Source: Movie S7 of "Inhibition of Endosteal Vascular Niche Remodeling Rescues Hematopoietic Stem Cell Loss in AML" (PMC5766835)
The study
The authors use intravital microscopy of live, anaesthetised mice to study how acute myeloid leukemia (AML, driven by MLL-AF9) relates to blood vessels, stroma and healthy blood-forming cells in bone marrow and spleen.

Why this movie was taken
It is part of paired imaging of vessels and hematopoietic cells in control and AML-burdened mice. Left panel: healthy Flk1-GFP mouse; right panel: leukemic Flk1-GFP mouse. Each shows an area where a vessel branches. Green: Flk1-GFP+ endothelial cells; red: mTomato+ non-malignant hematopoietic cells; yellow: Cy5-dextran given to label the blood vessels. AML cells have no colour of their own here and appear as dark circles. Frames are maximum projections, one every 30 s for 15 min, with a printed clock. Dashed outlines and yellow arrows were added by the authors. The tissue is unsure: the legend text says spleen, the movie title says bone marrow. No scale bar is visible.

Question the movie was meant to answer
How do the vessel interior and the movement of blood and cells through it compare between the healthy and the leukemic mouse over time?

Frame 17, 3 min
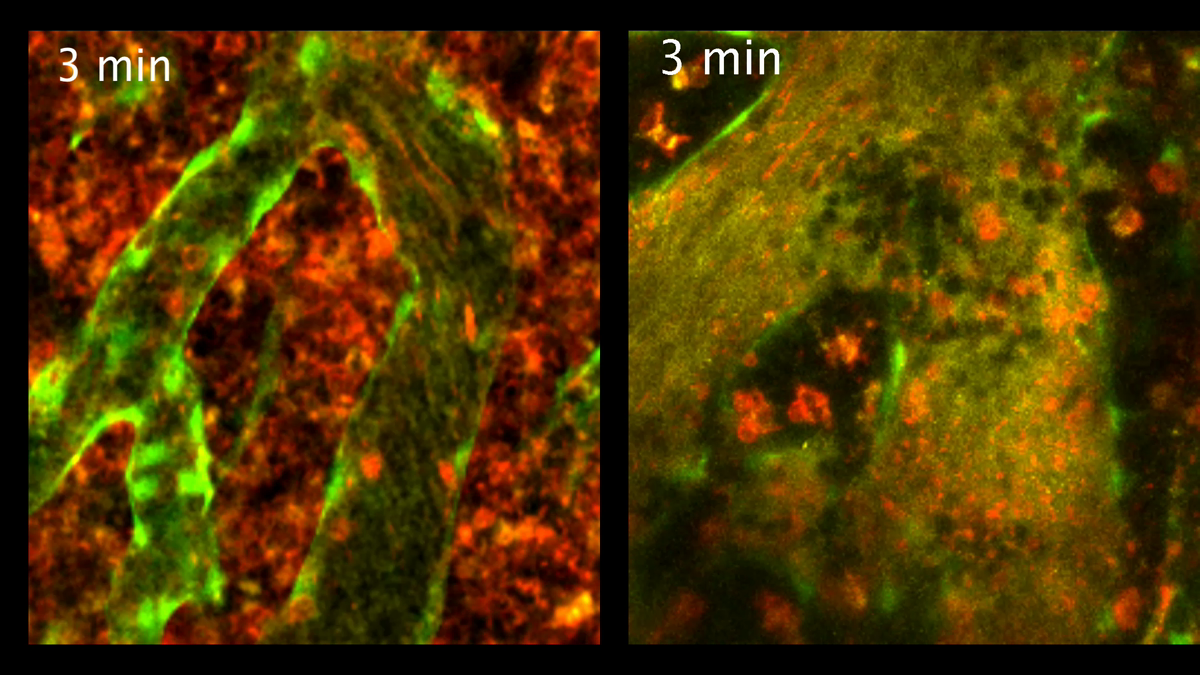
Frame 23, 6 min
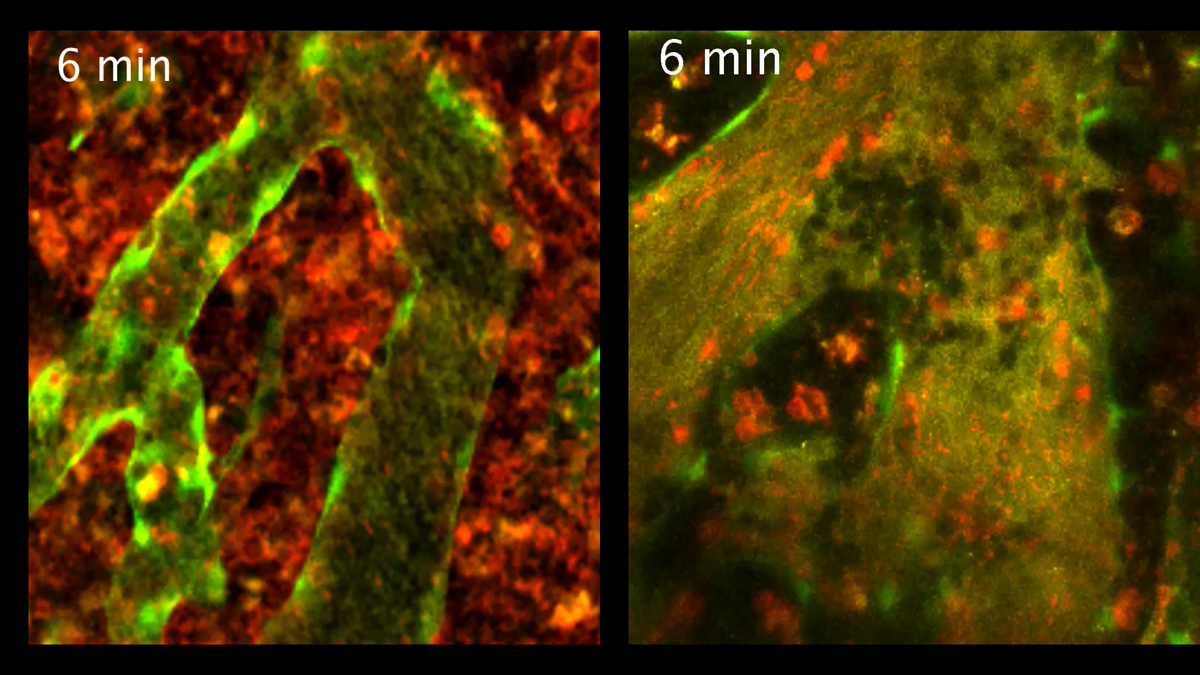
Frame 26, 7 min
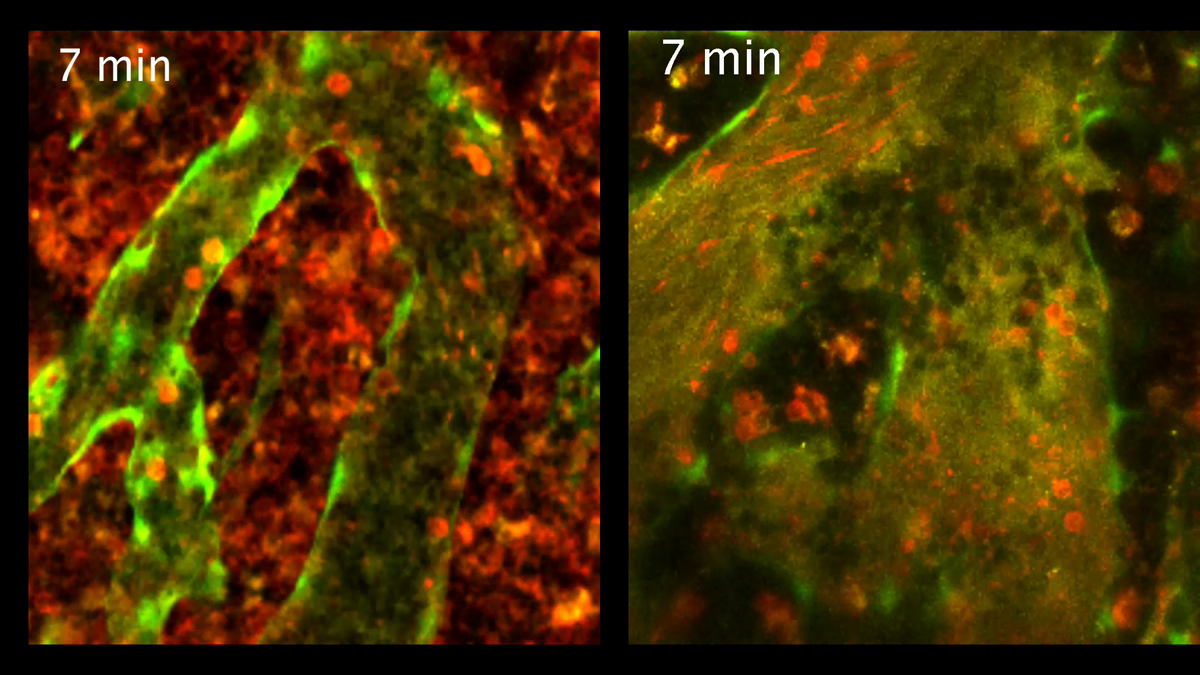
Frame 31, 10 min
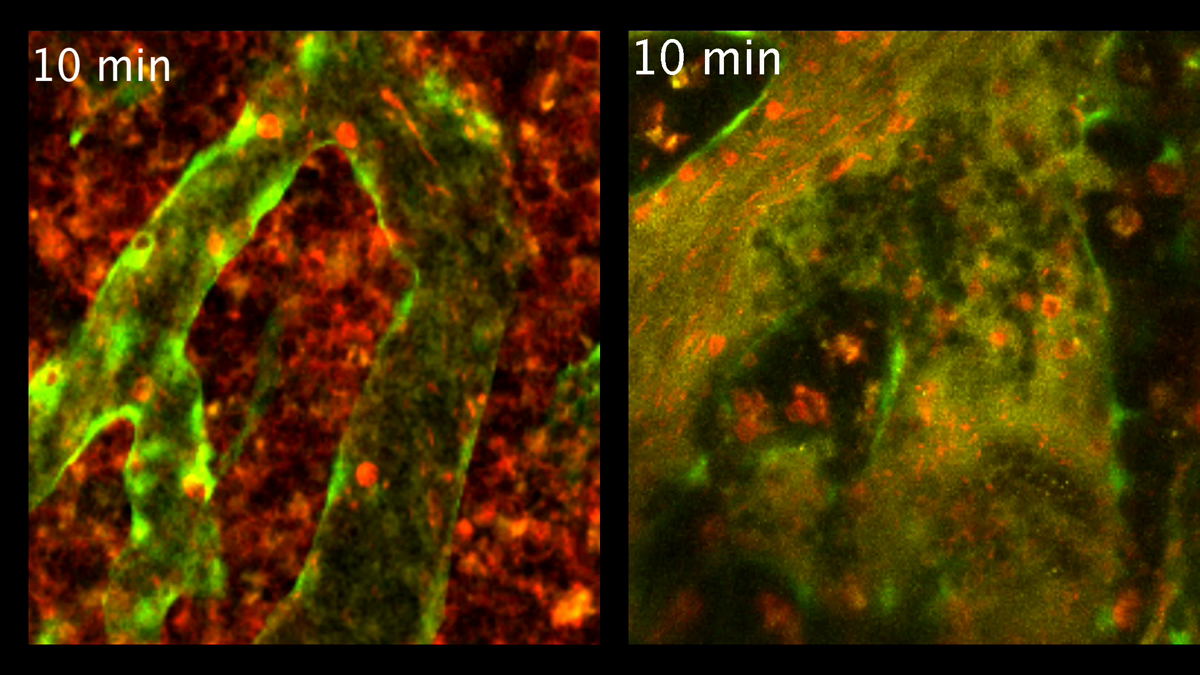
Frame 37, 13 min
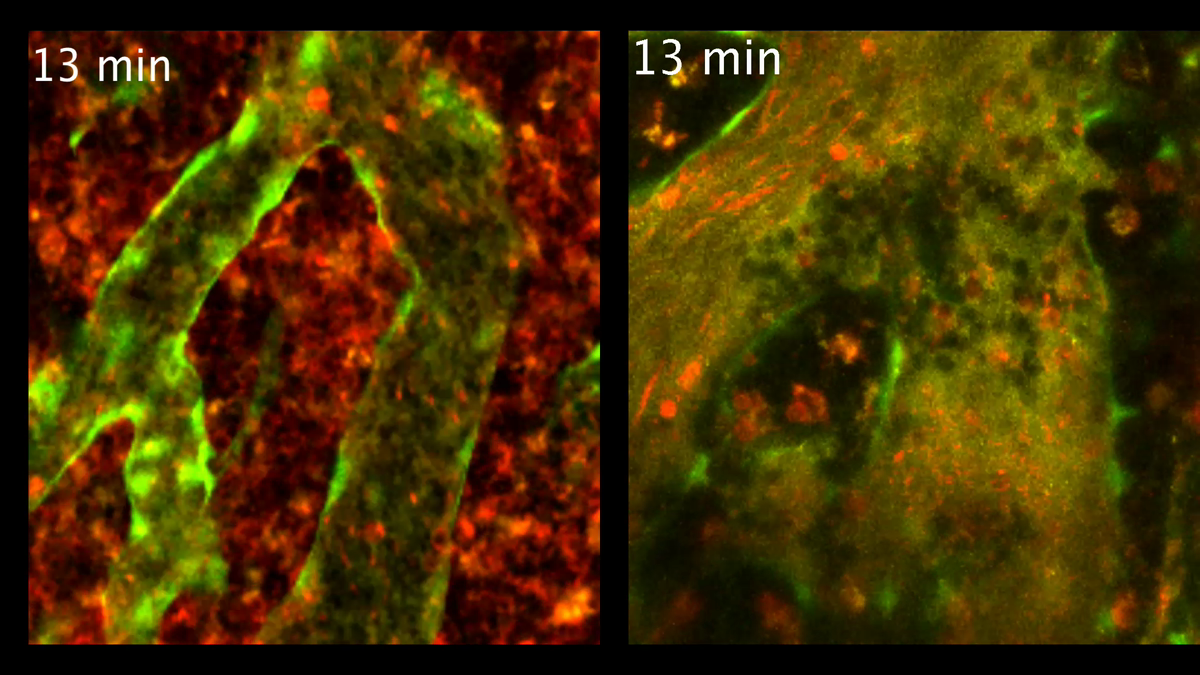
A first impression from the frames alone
The aggregate yields abruptly and then re-settles. The dark cells keep a recognisable arrangement to about 6 min, lose much of it between 6 and 7 min while stroma and endothelium stay fixed, then hold a new, broader arrangement. The cell held in the gap is lost at the same time. Just before and during this, stretched or chained mTomato+ profiles are prominent along the side-branch border of the mass (frames 22-25). Inference: the mass behaves like a weakly bonded material that yields to a flow change and rebonds. A burst of arriving cells is an alternative. A stick-slip aggregate could shed AML cells in batches.

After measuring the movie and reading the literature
Leukemia cell plug slips once, then re-jams
In one vessel of one leukemic mouse, the edge of a clump of probable leukemia cells at a vessel fork crept downstream, slid together in about one 30-second step, and then held still in a new arrangement for a few minutes.

What cannot be tested comes first. Adhesion, flow speed, depth and AML identity are not measured in this movie, and one test came out against a wide reading: in the gap, cells cannot be followed across the event better than chance (11 of 24 spots against 8 of 24 in a wrong-place control).

What remains is clear. In one vessel of one leukemic mouse, a mass of dark cells at a fork changed its arrangement abruptly, once in 29 frame pairs. Similarity between successive frames fell from about 0.88 to 0.47 at frames 24-25, in red as well as green. Stroma, opposite wall and flowing stream did not change, nor did the healthy panel. Drift, a splice or a simple focus jump are therefore unlikely, although movement in depth within the lumen is unresolved.

In the left lobe the change is collective. Ten of 12 dark spots could be matched across the event, all ten downstream, against four of 12 in the control. Steps grew over about two minutes and then stopped, while the nearby endothelium stayed within about a pixel. Gap cells were already moving downstream one step earlier (18 of 24, with a high control of 11 matches). Afterwards the gap locked: 24 of 24 spots matched at frames 28-29 and one moved downstream. Creep returned in the gap from frame 34 and in the left lobe by frame 39. The broadening was partly gradual, since the mass darkened before the slip, and the gap cleared again by the end.

So the reader's observation holds, with slow creep on either side of the slip. The material interpretation is partly supported: slip and re-locking are seen in one lobe, but failure and re-formation of bonds is untested, and packing alone could do it. The trigger is open. Red cells at the border were as plentiful at frames 14-16 without a slip; streak direction did not change; lumen brightness dipped at the event, which could mean more cells, altered flow or an excitation fluctuation. Shedding in batches was not shown.

The source paper states that AML clusters adhere inside vessels and compromise flow. Figure 5 and Figure S5 do not show their motion. The nearest other paper opened describes tumour clusters breaking at microfluidic bifurcations; adhesive leukostasis is established. What is left as new is the creep, single slip and re-locking of such a mass in vivo. None of the three other movies opened offered a comparable mass in the frames sampled, so it is a single example, best treated as a lead.

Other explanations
(1) Focal-plane jump or mouse movement: 3-5%. Against: stroma 0.96, wall 0.97, endothelium about 1 px. For: depth inside the lumen is unresolved. 
(2) Replacement of cells without coordinated movement: about 10% for the left lobe (10 of 12 matched, one direction; recognisable cells); about 50% for the gap at 24-25 (matching no better than null). 
(3) Burst of arriving cells pushing or joining the mass: 20-25%. For: red chain at its border at 23-25, lumen dip, darkening of the gap after. Against: equal red load at 14-16 without a slip. 
(4) Detector or dextran-excitation fluctuation: could explain the brightness dip, not the displacement. 
(5) Splice or encoding fault: about 2%; healthy panel, stroma and flow stream show no break and motion builds over several intervals.

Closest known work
Nearest, PMC5766835 (opened; source): same clusters, adherent and flow-compromising. Left as new: the mass itself creeps, one lobe slips, and it locks again. 
PMC13197843 (opened in passages): breast-cancer clusters dissociate at microfluidic capillary bifurcations. Same: a fork mechanically disrupts a cell cluster. Differs: in vitro, capillary-sized channels, other cells, dissociation and not slip and re-lock. 
PMC7603052 (opened in passages; review): selectin-mediated blast adhesion in leukostasis; no live plug mechanics in the passages read. 
PMC6446728 (opened in passages): AML migration and cluster size in marrow, not intravascular plugs. 
PMC4997318, PMC9604507 (search listing only, not opened): failure of bacterial streamers under flow; unstable platelet thrombi.

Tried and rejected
Divergent slip into both outlets (my first reading from block vectors): withdrawn, because gap matching at 24-25 is 11 of 24 against a null of 8. Red-streak burst as a specific trigger: rejected, frames 14-16 match it. Streak angle as a velocity proxy: no change, but no positive control. Whole-panel frame difference does not isolate the event. LoG counts too noisy in the overlapping mass, so gain or loss of cells is not established. Batch shedding: downstream dark patch at 31-33 comes about 3 min later and cannot be linked. Nine literature searches found no report of this event.

